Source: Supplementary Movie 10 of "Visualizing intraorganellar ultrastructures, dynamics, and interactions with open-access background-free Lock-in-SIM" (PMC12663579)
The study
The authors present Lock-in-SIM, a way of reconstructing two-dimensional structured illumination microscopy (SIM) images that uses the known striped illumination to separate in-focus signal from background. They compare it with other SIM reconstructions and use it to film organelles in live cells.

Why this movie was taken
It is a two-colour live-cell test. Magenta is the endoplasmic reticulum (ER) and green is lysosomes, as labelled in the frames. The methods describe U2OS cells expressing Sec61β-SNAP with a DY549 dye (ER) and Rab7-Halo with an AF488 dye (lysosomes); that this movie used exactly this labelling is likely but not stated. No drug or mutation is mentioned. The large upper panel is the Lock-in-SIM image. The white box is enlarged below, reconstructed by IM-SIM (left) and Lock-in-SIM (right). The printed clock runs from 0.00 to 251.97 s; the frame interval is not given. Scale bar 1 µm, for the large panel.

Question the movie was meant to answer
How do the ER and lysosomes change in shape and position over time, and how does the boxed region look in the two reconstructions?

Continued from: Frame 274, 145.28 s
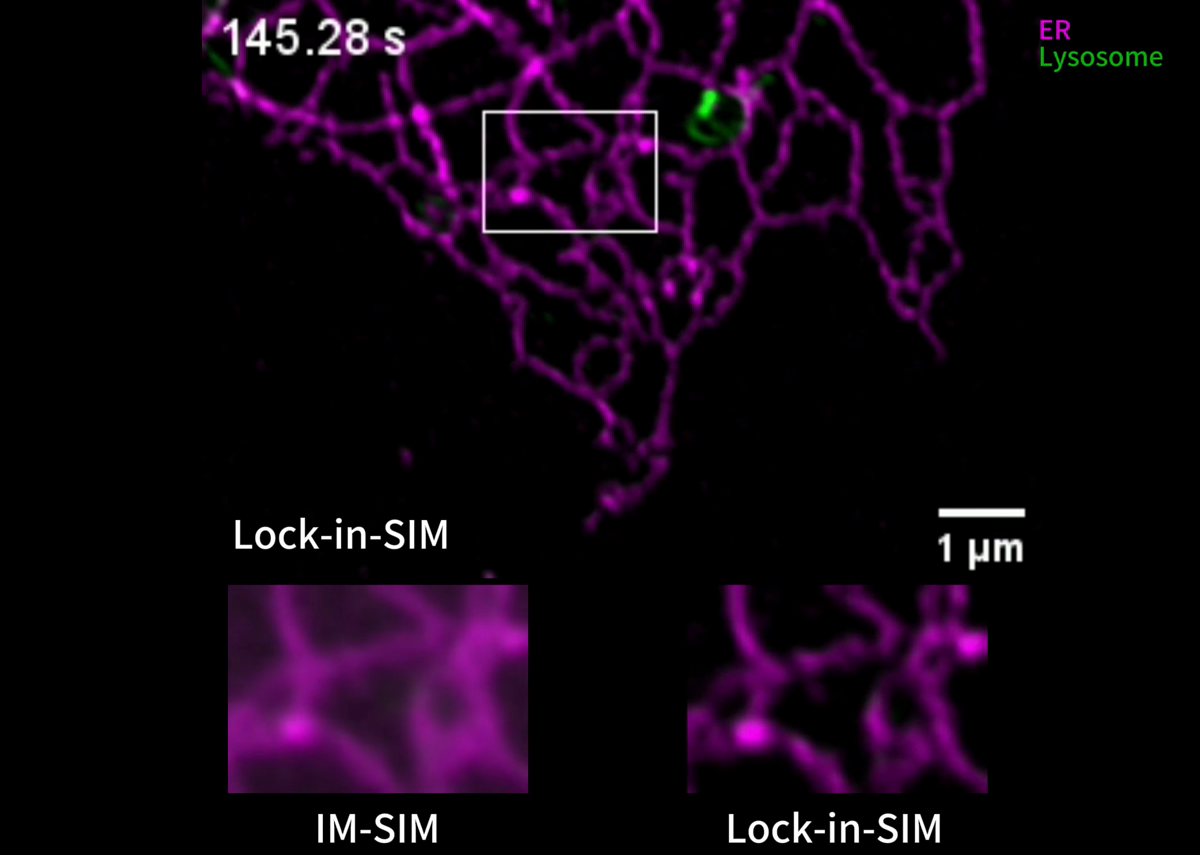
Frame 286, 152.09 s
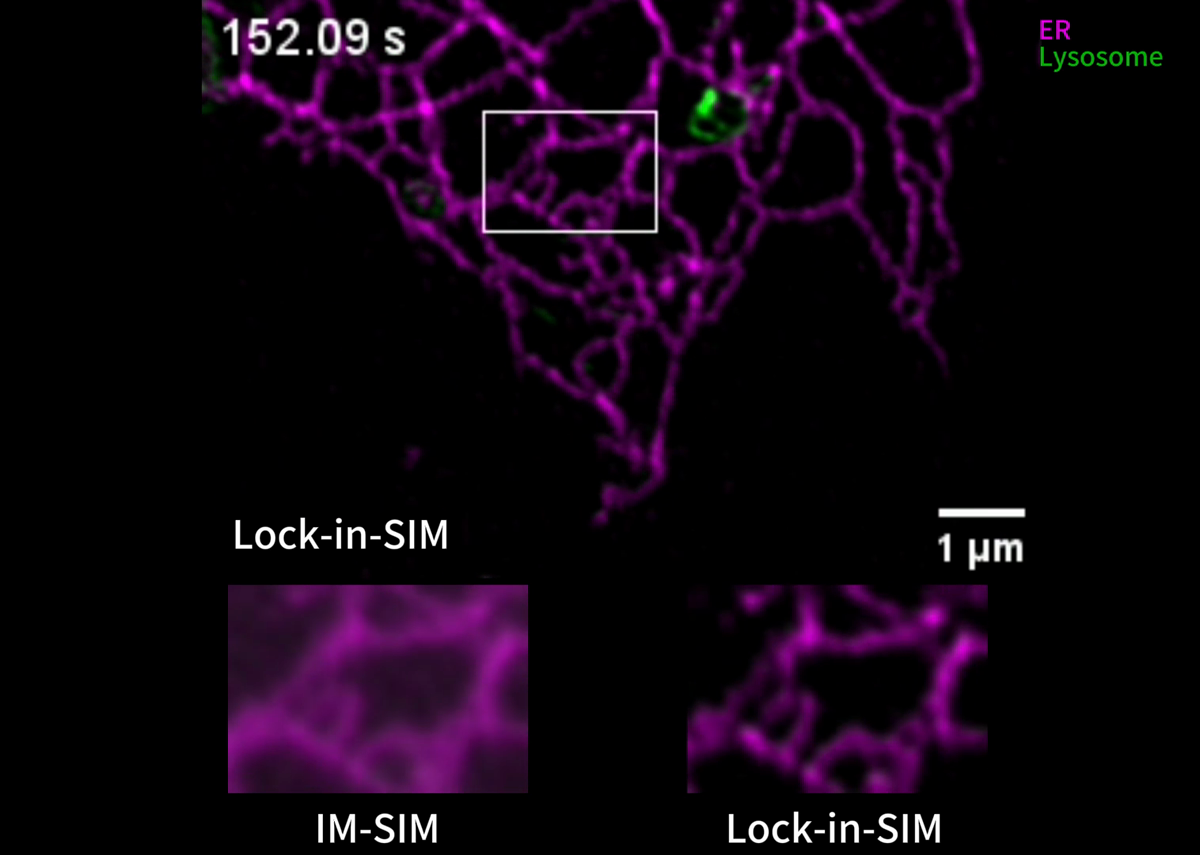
The ER redistributes membrane from its stored nodes into polygon walls and small loops, so the breakdown of the matrix is not as one-way as I implied. By 147.55 s the bright node on the flank away from the lysosome has dispersed, and the crowded loop on the lysosome side has given way to a smoother wall and a ring roughly 0.3 µm across below it. By 152.09 s a polygon about 1 µm wide fills the middle, while narrow, ladder-like meshes line the far flank and the ring has flattened. Junction sliding, with new fusions making the small meshes, would fit, though focus shifts could contribute.

Beyond the lysosome, two meshes become one rounded polygon, probably by junction sliding or strand loss. The strand from the outer ring's tail now stays joined to the stalk, as expected after fusion.

The lysosome's tubule stays inward-pointing throughout, brightest at 149.82 s and dimmer at 152.09 s, while its body barely moves: keeping a tubule does not by itself produce transport.

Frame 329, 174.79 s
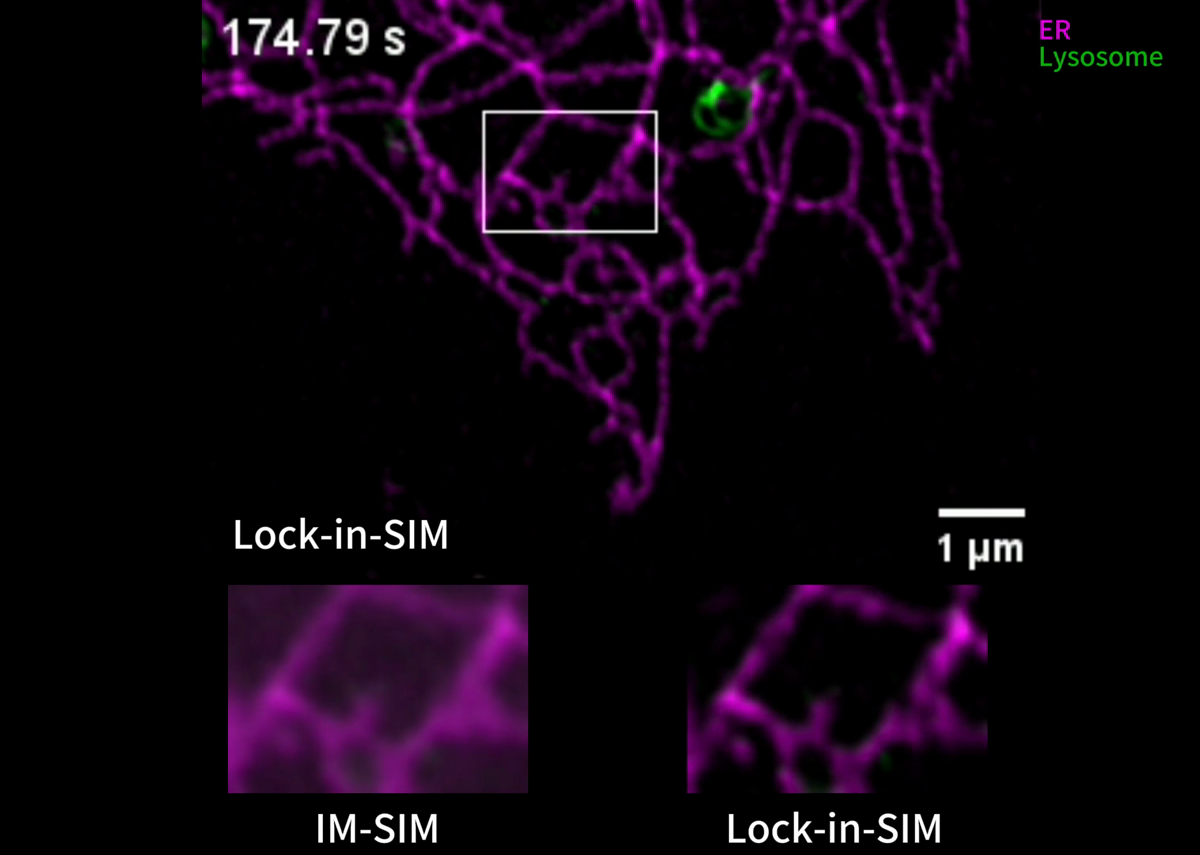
The ER opens the remaining boxed mesh into one large polygon. By 158.90 s the ladder-like meshes have given way to a wide opening with a side branch. By 161.17 s that branch ends freely, about 0.5 µm into an arched polygon, and by 165.71 s the walls are straight and the stub is shorter. Strand breakage, or a search that failed to fuse, followed by retraction under tension would fit. Packed membrane survives only along the lower border. Farther out, the tangle between box and tip also resolves into rounder loops, so the simplification is not confined to the box.

The left-flank lysosome, or late endosome, moves roughly 0.7 µm along the flank toward the cell interior, reversing its earlier outward drift. Its ring stays visible but stretches into an oval between about 156 and 170 s, with its long axis turning along its path, as expected if it is pulled through a crowded space or by opposing motors; it rounds up again once it slows. Its pace, near 0.03 µm/s, suggests intermittent transport or tethering. The large lysosome shifts only about 0.15 µm.

The right-flank free tubule retracts about 0.3 µm, mostly after 165.71 s, and the outermost tip shortens into a knob.

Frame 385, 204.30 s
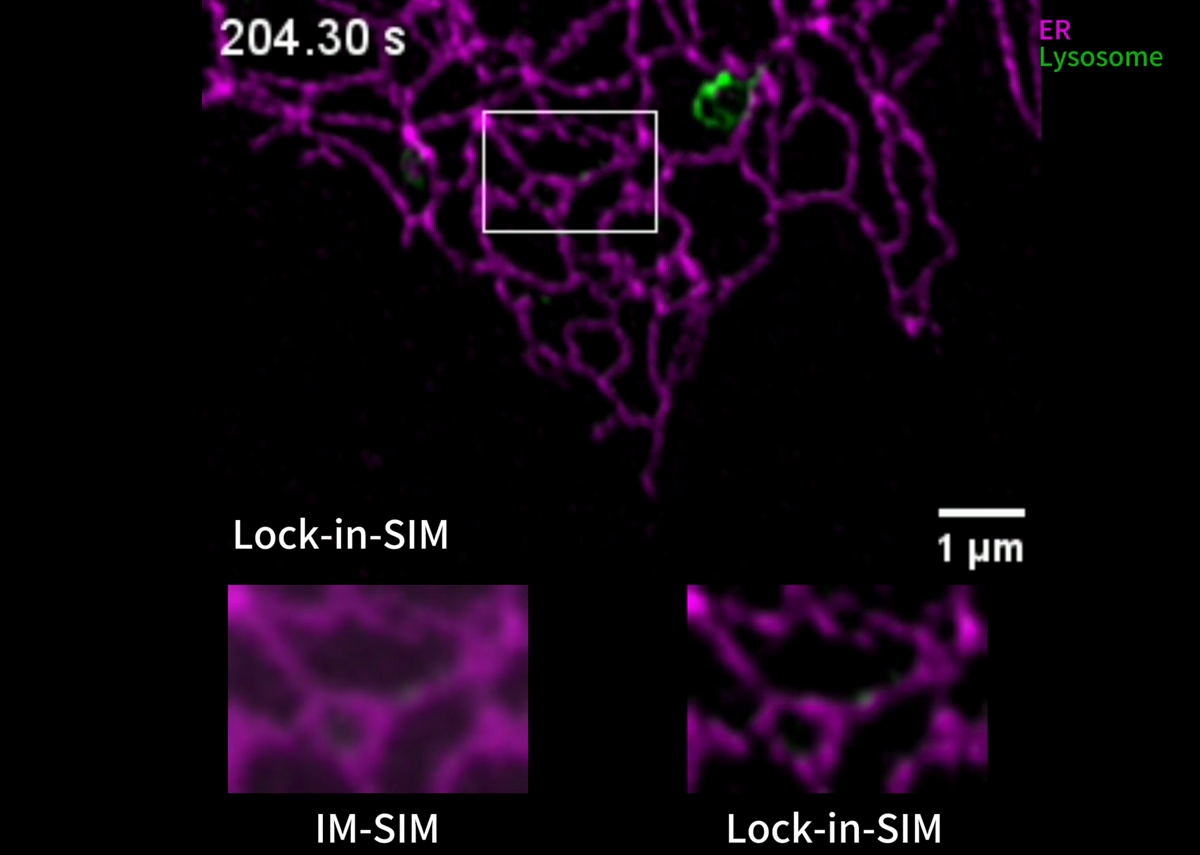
The ER holds the opened polygon in the box for about 25 s, then abruptly reshapes it. The stub is gone by 179.33 s, when a ring about 0.3 µm across closes at its base, and that ring persists beneath the polygon. From 199.76 to 204.30 s the left-flank corner node travels roughly 0.6 µm toward the cell interior, caught halfway at 202.03 s, and the adjoining wall reverses its slope. This supports a sliding junction over strand replacement. At about 0.15 µm/s it outpaces the passive junction mobility estimated in COS7 cells, near 0.03 µm/s (PMC11494354), so a cytoskeletal pull probably adds to tension. The polygon flattens beneath broken-looking strands.

The left-flank lysosome or late endosome travels about 1 µm toward the cell edge by 192.95 s, then returns roughly 0.6 µm, staying beside an ER strand. Such reversals suggest alternating kinesin and dynein pull on a shared microtubule. The large lysosome stays nearly in place, so nearby ER changes again occur without towing.

At the outermost tip, the knob and paired strands resolve into one thin tubule, consistent with stored membrane being drawn out or junctions zipping together.

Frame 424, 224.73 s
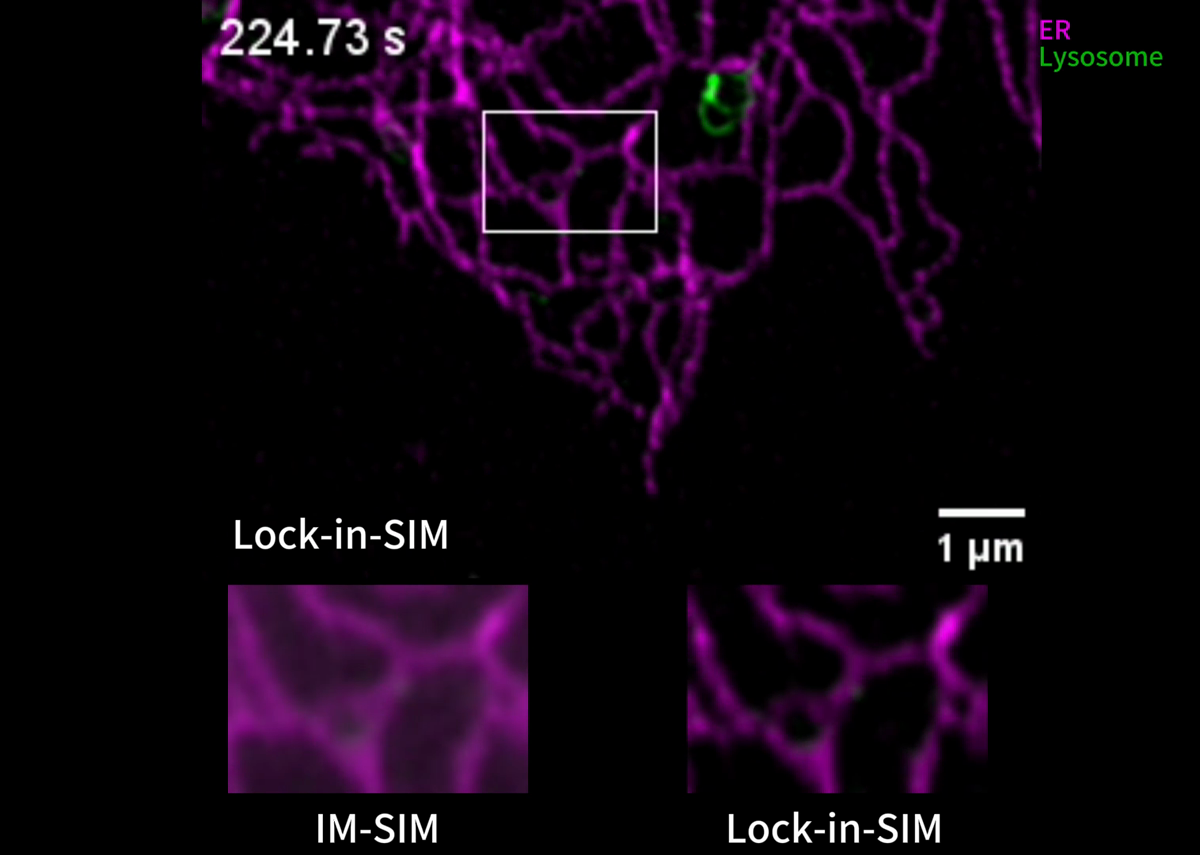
The ER repairs the boxed polygon's wall, then zips two of its tubules together. The upper wall looks continuous by 206.57 s, so the breaks I described were brief or a focus effect. From about 217.92 s its junction slides roughly 0.4 µm away from the lysosome side, leaving a single short strand to a bright node. By 224.73 s the opposite corner has opened beyond the box. Membrane tension favouring less total tubule length would explain the zipping.

A faint Rab7-type spot stays within about 0.1 µm on the lower wall throughout, and the junction ends beside it. It may be a small tethered endosome, though contact is unproven. The ring below also persists.

Beneath the large lysosome, the rounded polygon becomes boxy as a long wall straightens, probably under tension or along a microtubule. At the right flank, the tip extends about 0.35 µm and its knob opens into a loop, suggesting crowded tubules rather than a sheet. The outermost stalk thickens as strands gather beside it, but its tip holds. The large lysosome's cap narrows to a rod without a run.

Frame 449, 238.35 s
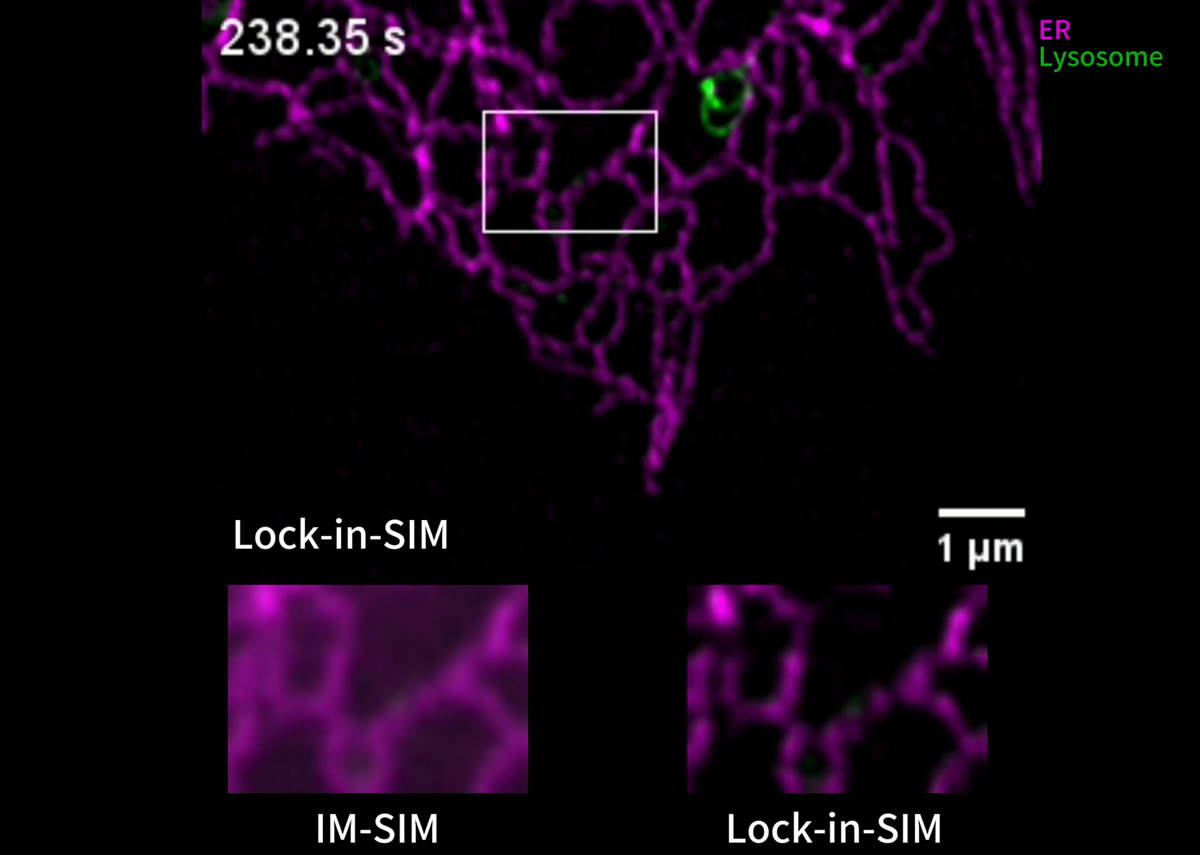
The ER splits the boxed polygon and then slides the new junction along its wall. At 227.00 s a second strand meets the upper wall, and by 231.54 s an upright tubule encloses a new polygon. Its lower junction travels roughly 0.5 µm toward the cell edge, reaching the small ring, and the polygon narrows to about 0.4 µm by 238.35 s. Fusion followed by zipping under tension would explain this, though a strand entering focus could add the divider.

The faint Rab7-type spot stays on the wall as the junction slides away, so it probably does not pin that junction. Similarly dim signal recurs inside the ring even as the ring shifts about 0.3 µm; a small endosome wrapped by ER is possible, but the signal is near background.

The left-flank lysosome's ring breaks up and sinks almost to background by 236.08 s, so it has probably left the focal plane. At the base of the outer stalk, a bright node opens into a loop and the stalk resolves into separate strands, again indicating crowded tubules, while its tip holds. The large lysosome stays put.

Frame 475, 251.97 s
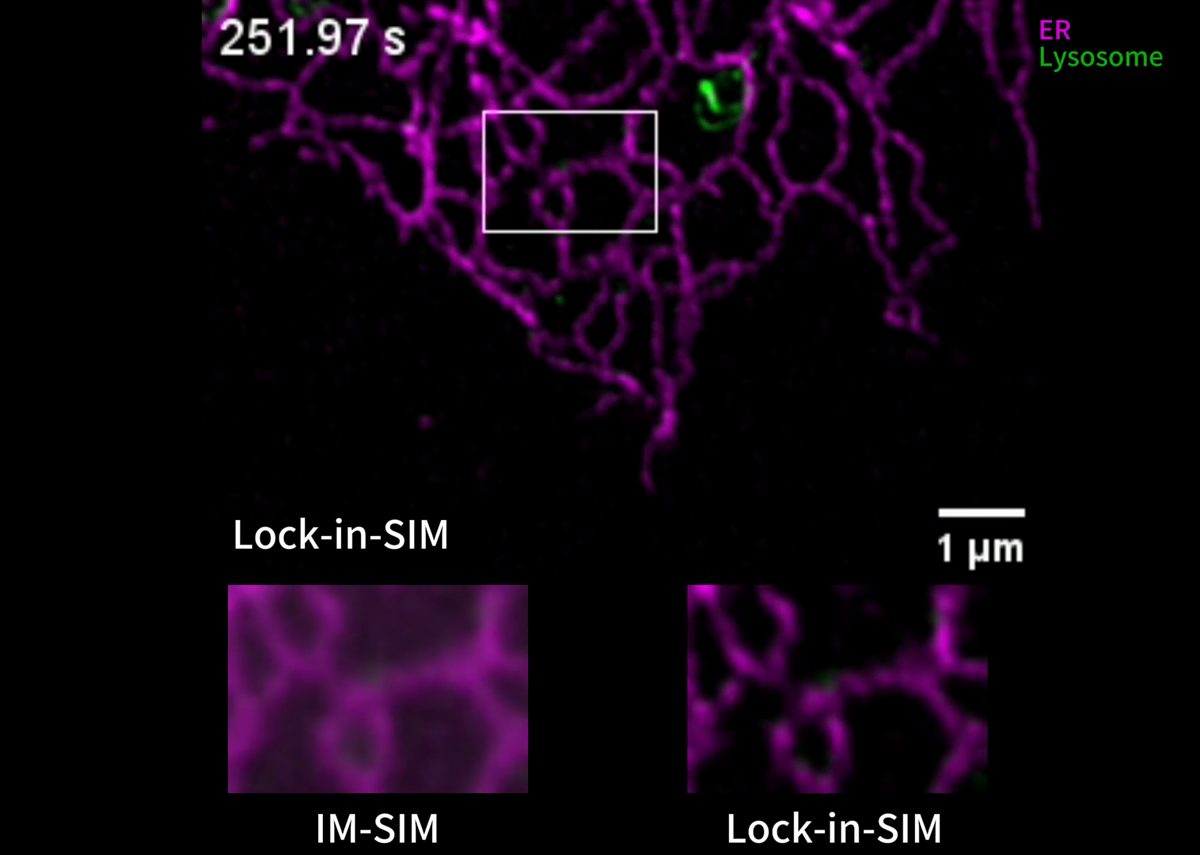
The ER ends the movie by zipping tubules together at several sites. At the outermost stalk, the tangle of strands gathers toward a node nearer the cell from 247.43 s, leaving one thin tubule of about 0.6 µm whose tip hardly moves. At the right flank, the terminal loop shrinks to a ring with a thin tail, and a neighbouring pair of long strands merges into a single tubule that ends roughly 0.25 µm farther out. A strand along the left-flank margin also pulls straight. Membrane tension favouring less total tubule length would explain these changes, though focus shifts could hide strands.

In the box, the narrow polygon tapers and its divider seems to end freely at 245.16 s, but its outline is rounded by 251.97 s, so the network again repairs or replaces walls within seconds. The small ring persists. The faint Rab7-type spot shifts about 0.2 µm and sits slightly off the wall at 249.70 s, weakening my tethering suggestion.

ER still lines the large lysosome's far side, and the lysosome keeps its two compartments and its inward tubule, yet the body barely moves: the mesh keeps remodelling without its transport.

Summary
The ER works as one continuous membrane whose tubules grow, fuse, slide and retract while the network stays joined. In other cells, motors or microtubule tips extend tubules, atlastins fuse them, and tension shortens them (PMC11494354); this movie shows shapes, not those molecules. From 0 to 27 s, polygons by the large lysosome shrink, split and reopen within seconds. From about 30 to 45 s the ER packs into a matrix, a tangle of strands with shifting holes, which dominates the box until about 110 s. It then opens unevenly, leaving simple polygons by about 165 s that continue to split and zip together until 251.97 s. Edge tubules advance and retract in episodes.

The large Rab7-type lysosome keeps one membrane tubule throughout. Until about 104 s the tubule's tip stays almost fixed while the body closes on it, moving away from the box. The tubule then swings toward the cell interior by about 111 s, and the body follows from 115.77 s. Its net shift is roughly 0.6 µm, inward and away from the box. The left-flank lysosome reverses direction repeatedly and fades to background near 236 s. ER remodelling mostly proceeds without lysosome towing.

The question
The movie answers this partly. It clearly shows the ER changing shape: open mesh at 0.00 s, matrix at 81.72 s, open polygons at 152.09 and 251.97 s. Lysosome shape and position are also readable, from the cap, ring and edgeward-slanting tubule at 0.00 s to the displaced, rod-bearing, two-compartment ring with an inward tubule at 251.97 s. In the box, IM-SIM blurs the matrix into a near-continuous sheet, while Lock-in-SIM shows strands and pores (81.72 s); both show the larger openings. Without an independent reference, the finest pores cannot be confirmed as real. Focus shifts and 2.27 s sampling leave individual fusions and breaks uncertain, and no frame tests cause.

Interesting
First, the matrix assembles and dissolves in under three minutes without a stated stimulus. It may be a membrane reserve or a local excess of junctions over tension; a sheet with moving nanoholes, as seen in other cells (PMC6314542), could look similar. I am fairly sure of the reversal but not the cause. Fast volumetric imaging would exclude focus drift; depleting atlastin or lunapark, or changing membrane tension, would test the mechanism.

Second, the large lysosome's tubule changes direction before its body does (106.69 to 115.77 s), and earlier the body closes on a nearly fixed tip. The tubule may steer it, while an ER strand that crosses the tubule and lines the body, or opposing motors, holds it back. My confidence is moderate for the order, low for cause. Imaging microtubules and a contact-site reporter, then inhibiting dynein or depleting the lysosomal kinesin StARD9, which lysosome tubules and motility need in other cells (PMC10203878), would test this.

Third, a small, apparently detached ER-channel spot stays visible beyond the network edge in nearly every image, wandering about 1.5 µm along the margin and then partly back. That persistence argues against a brief flicker. It could be a mobile ER-derived vesicle, like the ribosome-associated vesicles that carry Sec61β in secretory cells (PMC7112762), a tubule tip whose link is out of plane, or debris; confidence is low. A luminal ER marker and photobleaching would show whether it is connected.

